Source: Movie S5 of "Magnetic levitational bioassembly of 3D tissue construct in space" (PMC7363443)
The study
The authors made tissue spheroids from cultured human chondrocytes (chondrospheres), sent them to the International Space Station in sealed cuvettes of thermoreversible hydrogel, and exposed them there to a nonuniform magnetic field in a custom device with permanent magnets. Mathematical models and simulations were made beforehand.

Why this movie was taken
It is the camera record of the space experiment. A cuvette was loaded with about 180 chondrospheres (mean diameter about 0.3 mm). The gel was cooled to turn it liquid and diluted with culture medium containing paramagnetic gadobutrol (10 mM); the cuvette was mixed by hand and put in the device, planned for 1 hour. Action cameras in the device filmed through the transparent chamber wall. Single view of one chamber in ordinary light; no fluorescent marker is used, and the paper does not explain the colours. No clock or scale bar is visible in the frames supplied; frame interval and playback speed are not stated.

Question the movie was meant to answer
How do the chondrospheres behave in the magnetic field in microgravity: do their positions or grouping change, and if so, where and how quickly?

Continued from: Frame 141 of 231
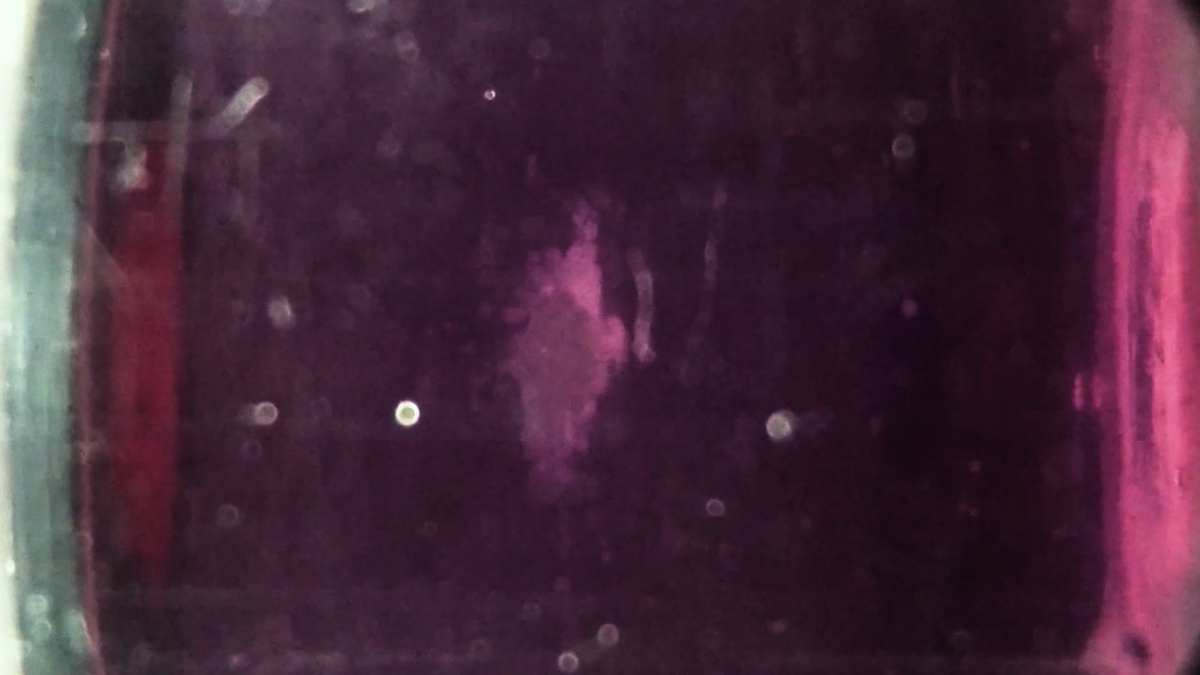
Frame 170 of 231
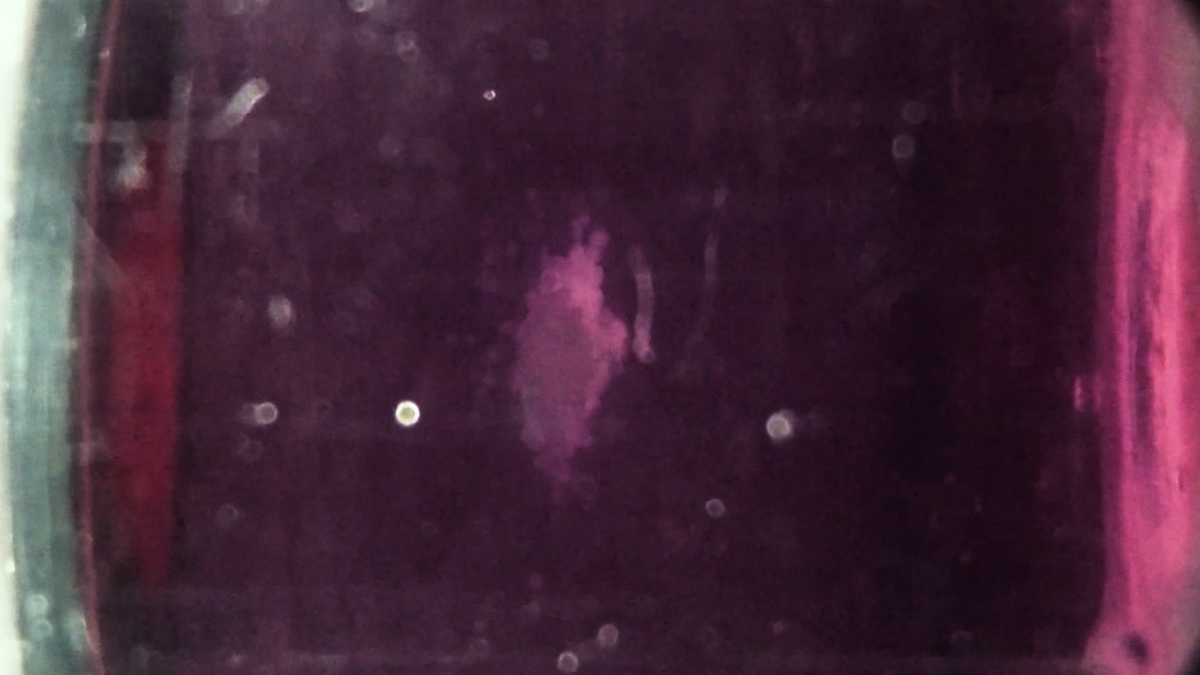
The last bright straggler joins the assembly, showing that chondrospheres are still collected from across a large part of the chamber. This probable spheroid keeps accelerating until about midway, doubling its speed to more than one diameter per frame, then slows as it nears the body. It settles into the notch above the flank lobe facing the bright end wall and can no longer be told apart there. Such a rise and fall fits a ride on the inward stream between the eddies, which spreads and weakens before the assembly, with the magnetic trap completing the capture. A magnetic force that peaks midway would also fit.

Collection is not quite complete. A handful of bodies, fainter and probably smaller than spheroids, still circle near the end wall, mainly in the lower eddy. Magnetic drift falls steeply with size, so the flow can hold them out of the trap.

The assembly itself hardly shortens. Its upper tip draws in a little and rearranges from a knobbly point into a short fork, and loose spheroids on the opposite flank settle inward. The magnetic push is probably now balanced by contact between spheroids, leaving mainly local repacking.

The rounded internal border softens, so if two masses overlapped, they are probably merging by packing. Bumpy edges persist, with no sign of tissue fusion.

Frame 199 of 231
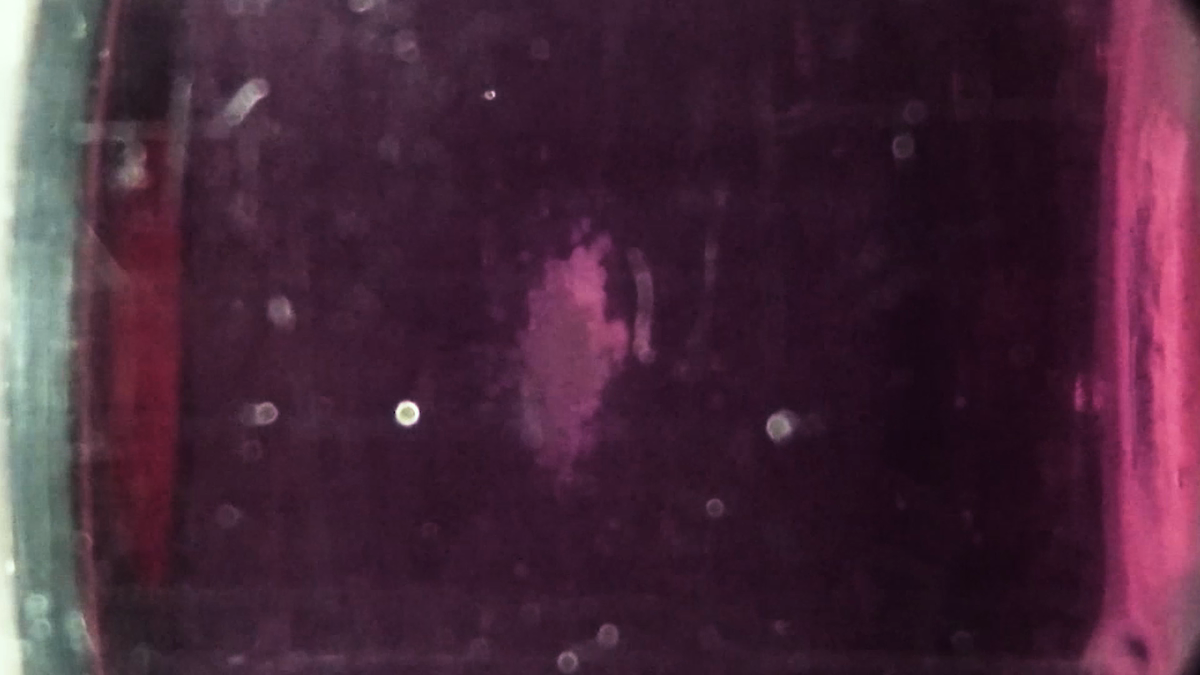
The chondrosphere assembly is now close to mechanical balance: the trap still presses the spheroids inward, but those already in contact resist, so little net movement remains. The body stays in place and keeps its broad middle, shortening only slightly as the lower tip and upper fork each draw in by about a spheroid diameter or less. This is much slower than the earlier collapse, and no bright new straggler crosses the chamber. Near the bright end wall several faint, small bodies still turn in the lower eddy, so the assembly is holding its place beside liquid that moves.

The edge still rearranges. Spheroids below the fork settle into a blunter upper shoulder, while the flank lobe facing the bright end wall stands out again beneath a small notch. The notch had been filled by the newly arrived spheroid, which soon sinks into the flank. A newcomer that can still roll or slide into place is probably held more by confinement than by firm bonds.

The duller central mass and brighter upper one remain distinguishable, so complete merging is unproven. Lasting bumps, and no progressive smoothing of the outline, suggest a packed aggregate without visible tissue fusion.

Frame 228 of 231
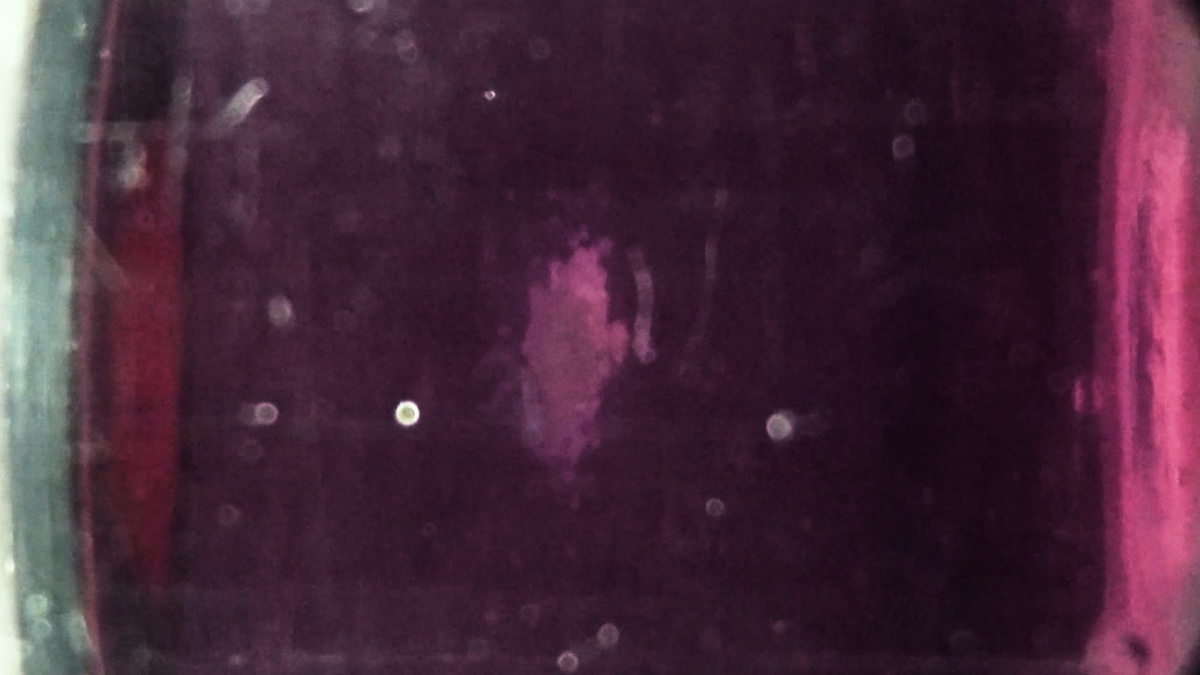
The chondrosphere assembly is holding in the trap with only slow repacking, so magnetic compression and contact between spheroids are nearly balanced. Its position and broad middle persist, while the upper fork settles into a blunter, knobbly end and both tips draw in by no more than about a spheroid diameter. Loose spheroids on the flank away from the bright end wall thin out, probably settling against the body, while the opposite lobe and notch remain. Individual bumps persist, so the movie supports assembly by packing and leaves fusion undemonstrated.

Near the bright end wall, a speck that looks smaller than a spheroid moves inward on the midline side of the lower eddy, then turns about half a circle back toward the side wall without approaching the assembly; a few others wander nearby. They may be small spheroids, debris or cell fragments: magnetic drift falls steeply with size, so the current still carries them. The same circulation that earlier fed spheroids inward therefore still runs, while the packed assembly beside it does not move, which favours trapping over flow as what holds it.

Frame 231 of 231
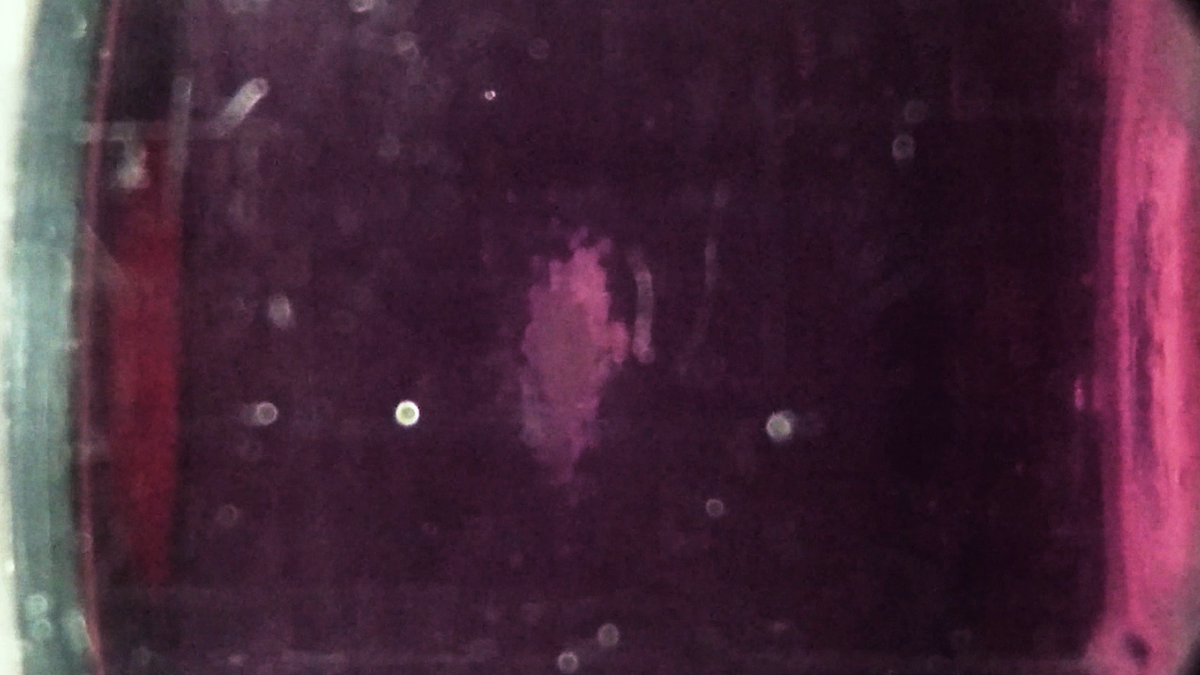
The chondrosphere assembly does not visibly change over these last frames: it keeps its place, its broad middle, the flank lobe facing the bright end wall and its knobbly upper end, and any differences along its edges are no larger than frame-to-frame flicker. That fits spheroids pressed into contact by the magnetic trap and resisting further packing, although so short an interval cannot exclude continued slow compaction.

Taken together, the movie shows dispersed spheroids gathering from opposite sides into one body, quickly at first and then ever more slowly, without the assembly scattering again. Two opposite eddies near the bright end wall ran through nearly the whole record, carrying bodies inward along the midline and round again. They probably helped deliver late spheroids, but circulation alone would not build and hold a compact body. Trapping in the weak-field region against viscous drag explains that best, although there is no field-free comparison here, and real rates cannot be given without a clock. The bumpy outline still shows packed spheroids. Whether their chondrocytes have begun to adhere across the contacts, the first step toward fusion, would need longer culture and histology.

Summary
Chondrospheres are balls of cultured chondrocytes. In medium made paramagnetic by gadobutrol, a nonuniform field should push these less magnetic bodies toward its weakest region, against viscous drag and almost without sedimentation. The cells need not crawl or signal.

With no clock, times are frame numbers. At frame 1 the spheroids were scattered through the chamber, some in loose groups. By frame 31 they had narrowed into a column, with both ends closing inward. From frames 44 to 83 the column shortened into a nearly continuous spindle with a broad middle, absorbing a compact cluster on its flank. By frame 112 an internal border had faded as spheroids rearranged; another rounded border appeared by frame 141. Near the bright end wall, two opposite eddies carried bodies along the wall, inward along the midline and round again, from the first frames to nearly the last. The last bright straggler came down that midline and lodged in the flank by frame 170; a few fainter bodies kept circling. Afterward the tips drew in only slightly and the edges repacked, until change was no longer visible over frames 228 to 231. Contact between spheroids probably then balanced the magnetic push. Bumpy outlines persisted, so this is packing, with no demonstrated tissue fusion.

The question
The movie answers this partly. Positions and grouping clearly change: dispersed spheroids (frame 1) become a column (frame 31), a spindle (frame 83) and one compact body near the middle of the chamber (frame 170) that stays in place through frame 231. Narrowing along the chamber is half done by about frame 23, shortening across it by about frame 47; most of both is done by frame 83, then change slows. Real rates need the missing frame interval. The authors' simulation likewise collapses along the chamber first and across it later. Residual or driven flow is present, so inward travel near the end wall is not purely magnetic. But circulating liquid would not by itself build and hold a compact body, and the spheroids converge from both sides without scattering again, which favours magnetic trapping. Without a field-free control or a field map the movie alone cannot prove the cause. A single view also leaves the three-dimensional shape, overlap in depth and exact spheroid count unresolved.

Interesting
1. A compact lobed cluster, present from frame 1, was carried into the assembly as a unit (frames 60 to 112). Its spheroids may have adhered during storage in the gel. Moderately likely, though overlap in depth could mimic this. Test: image cuvettes before mixing, and section clusters for cadherins and shared matrix.

2. A late spheroid lodged in a flank notch and soon sank in, reopening the notch (frames 163 to 178), while individual bumps lasted. Contacts are probably held by confinement, with little adhesion yet. Fairly sure for the edge, unsure for the core. Test: remove the field at set times, see whether the body falls apart, and follow contact rounding over hours to weeks.

3. The eddies persisted, and one probable spheroid sped up about tenfold between leaving the end wall and mid-crossing (frames 112 to 150), then slowed. Unevenly mixed or warmed gadobutrol medium may convect in the field, as gadolinium solutions do elsewhere [PMC8521529]; this would stir nutrients and deliver spheroids, but keep the smallest out of the trap. Eddies: sure; their cause: low confidence, as leftover mixing or a warm wall fit too. Test: track inert beads with known timing, with and without the field, after thorough mixing at even temperature.

